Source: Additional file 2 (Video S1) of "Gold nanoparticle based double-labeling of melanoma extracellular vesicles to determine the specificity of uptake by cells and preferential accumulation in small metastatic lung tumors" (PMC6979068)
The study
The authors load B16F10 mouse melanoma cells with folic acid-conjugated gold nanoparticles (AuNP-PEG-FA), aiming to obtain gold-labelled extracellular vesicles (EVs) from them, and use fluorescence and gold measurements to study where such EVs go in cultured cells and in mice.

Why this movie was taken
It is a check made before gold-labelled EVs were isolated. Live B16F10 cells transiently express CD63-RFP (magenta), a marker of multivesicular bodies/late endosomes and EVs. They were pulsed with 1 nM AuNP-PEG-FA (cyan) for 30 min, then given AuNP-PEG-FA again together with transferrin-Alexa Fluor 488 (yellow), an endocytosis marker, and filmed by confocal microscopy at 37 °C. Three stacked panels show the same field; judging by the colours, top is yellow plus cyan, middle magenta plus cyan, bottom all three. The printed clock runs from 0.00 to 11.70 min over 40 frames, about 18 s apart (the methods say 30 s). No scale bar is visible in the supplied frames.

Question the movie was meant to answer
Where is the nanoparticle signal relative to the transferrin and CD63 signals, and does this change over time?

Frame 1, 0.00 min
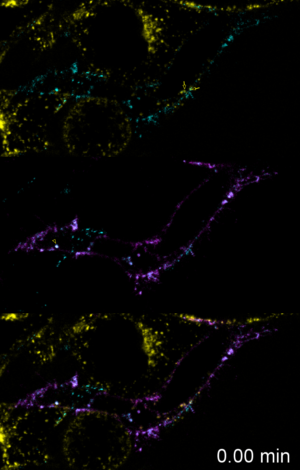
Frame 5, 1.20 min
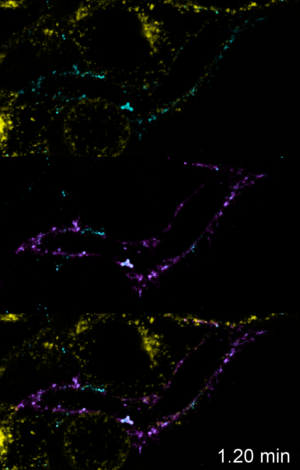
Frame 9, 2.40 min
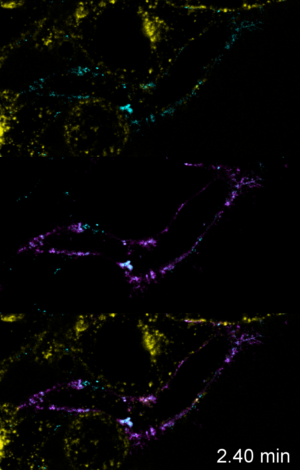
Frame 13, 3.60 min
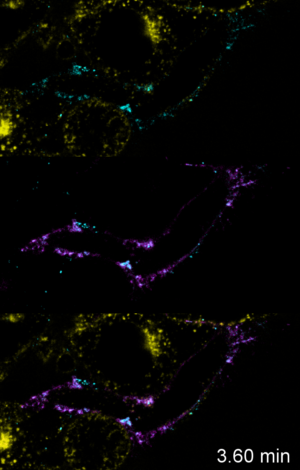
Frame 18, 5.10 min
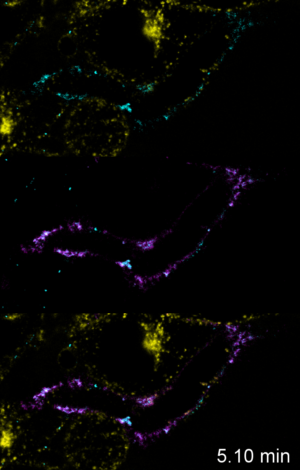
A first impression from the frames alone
The gold-rich, CD63-expressing cell is hollow for all three markers and holds little transferrin of its own. Frames: CD63 and gold trace margins and protrusions. The space between them stays almost empty of CD63, gold and transferrin, and no perinuclear transferrin cluster appears there, while adjacent cells are full of transferrin puncta. Knowledge: CD63 is mainly in late endosomes, so cytoplasmic puncta would be expected. Inference: the low gold-transferrin overlap may arise partly because most gold sits on a cell that shows little transferrin, not because gold avoids transferrin compartments within a cell. CD63 overexpression might change uptake or surface composition, the cell might be unhealthy, or the section might cross a nucleus or a thin region. Surface gold on CD63-rich membrane would fit as well as gold in multivesicular bodies.

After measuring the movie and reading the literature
CD63 and gold outline a cell's edge
In the one cell that makes the fluorescent CD63 tag, CD63 and the gold signal trace the cell's edge and part of the "hollow" inside looks like its nucleus, so this film alone cannot tell whether the gold is on the surface or in vesicles just beneath it.

First, the limits. There is one CD63-RFP cell in one plane of one movie, and no nuclear stain, membrane dye, z-stack or acid wash. Cause and mechanism are untested.

The movie asked where folate-gold sits relative to transferrin and CD63. The first reader saw a CD63 cell that is hollow for all three. In that 1 of 1 cell, CD63 and gold do trace the edge, with fine spikes, and hold under 0.5% of their signal in dark interior regions covering 18% of the cell. Of all gold signal, 90% is on this cell.

The emptiness is less strange than it seems. The right lobe's void lacks even the faint transferrin haze of the medium (98% zero pixels, against 80% in medium and 97% in a neighbour's nucleus), and has a similar area to that nucleus. A nucleus is the simplest inference. The left lobe and neck are sparse but contain transferrin puncta (2.8 and 5.2 per 1000 px, neighbours 5.4-10). A perinuclear transferrin cluster is missing in this plane, but it could lie above or below, and some other neighbours show none.

The overlap argument receives mixed support. Outside the CD63 cell, gold overlaps transferrin in 22% of pixels, above all 24 shifted controls; inside, in 7.2%, above 22 of 24. Thus one cell dominates a pooled figure. But overlap inside is weak rather than absent, the right margin exceeds its controls while the left lobe does not, and transferrin cover is only modestly lower in this cell (5.6% against 7.4%). That low transferrin explains low overlap is not shown.

Two measurements changed my reading. Gold first appeared to lie outside CD63 on the right margin. Five margins together show a downward shift whichever way the edge faces, so this is a channel offset and no evidence for surface gold. And bleed-through of RFP into the gold channel cannot explain all the gold, because ratios vary several-fold, but may contribute. Frame 1 also carries arrow-shaped marks.

Fig. 4 shows the same cell; the passages read conclude traffic to multivesicular bodies without discussing the edge pattern. Fig. 5b shows gold within a vesicle outline, and Fig. S2g gold in the outer membrane of EVs, so bound and internal gold remain about equally likely. CD63 at the plasma membrane is known, though tagged wild-type CD63 is usually mostly endosomal. What remains is a caution about one published cell.

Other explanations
1. CD63 overexpression lowers Tf uptake. For: no visible Tf cluster; fewer Tf puncta in the left lobe. Against: Tf on the medium-facing margin and some gold-Tf overlap there; other neighbours, not expressing CD63, also lack a cluster in this plane. n = 1. About 15%.

2. Tf cluster and CD63 endosomes lie out of plane. For: single plane, and the neighbour's cluster grows within the movie. Not testable here. About 50% as a contributor.

3. CD63-RFP bleeding into the gold channel. For: r = 0.74, and gold is almost never zero at bright CD63. Against: gold/CD63 ratio 5th-95th percentile 0.15-0.75 on the left and 0.13-1.76 at the neck clump; 80% of gold stays on this cell after subtracting 40% of CD63. Partial bleed-through about 35%; whole cause below 10%. No gold-free CD63 control exists.

4. Internal gold in endosomes beneath the membrane, as the authors conclude. For: gold-Tf overlap above shifted controls on the right margin; Fig. 5b shows two gold particles within a vesicle outline. Against: almost no gold deeper in the cell. About 45%, equal to surface-bound.

5. Dying cell. Against: shape and spikes persist for 11.7 min. No viability dye in this movie. About 10%.

6. Void is a vacuole (about 10%, not excluded) or an extracellular gap (unlikely: darker than medium).

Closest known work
Nearest opened: PMC9512851 (passages). Same: CD63 sits at the plasma membrane when its endocytosis signal is lost, and cargo buds about 5-fold better from there. Differs: wild-type CD63 in transfected cells was at endosomes; no gold, no transferrin.

PMC8289845 (passages). Same: live tagged CD63 is partly and transiently at the plasma membrane. Differs: it returns to late endosomes at steady state, HeLa, no gold.

PMC11919600 (passages). Same: says CD63 can be found on the plasma membrane, typically at lower abundance. Differs: normal location of overexpressed CD63 reported.

PMC4311903 (search result only): folate-gold and KB cells, no CD63.

Left as new: only that the single published CD63-RFP/folate-gold cell shows an edge pattern that its text does not discuss. A remembered paper on CD63 as an expression-dependent inhibitor of endocytosis was searched for and not found; it is a lead only.

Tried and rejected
- Uniformly hollow cell: rejected (puncta in left lobe and neck).
- Gold outside CD63 as evidence for surface binding: rejected; five margins show a downward channel offset.
- Gold-Tf overlap at chance throughout the CD63 cell: rejected in that form; the right margin is above shifted controls at most thresholds.
- Pure RFP bleed-through: rejected by variable ratios.
- Tf clearly inside the CD63 line on the right margin, which would show internal endosomes: not found (median +0.2 to +0.35 px). The Tf shifts on the two margins whose mask includes a neighbour (left-lobe lower, mid upper) are not interpretable.
- Whole-pixel gold/CD63 registration found no shift in eight regions; the offset is sub-pixel in most margins.
- Tf-to-CD63 crosstalk: CD63 rises only where Tf is near saturation, relevant only to the neighbour's cluster.
- Left-lobe void segmentation was unstable (1-16 µm2) and was not used.

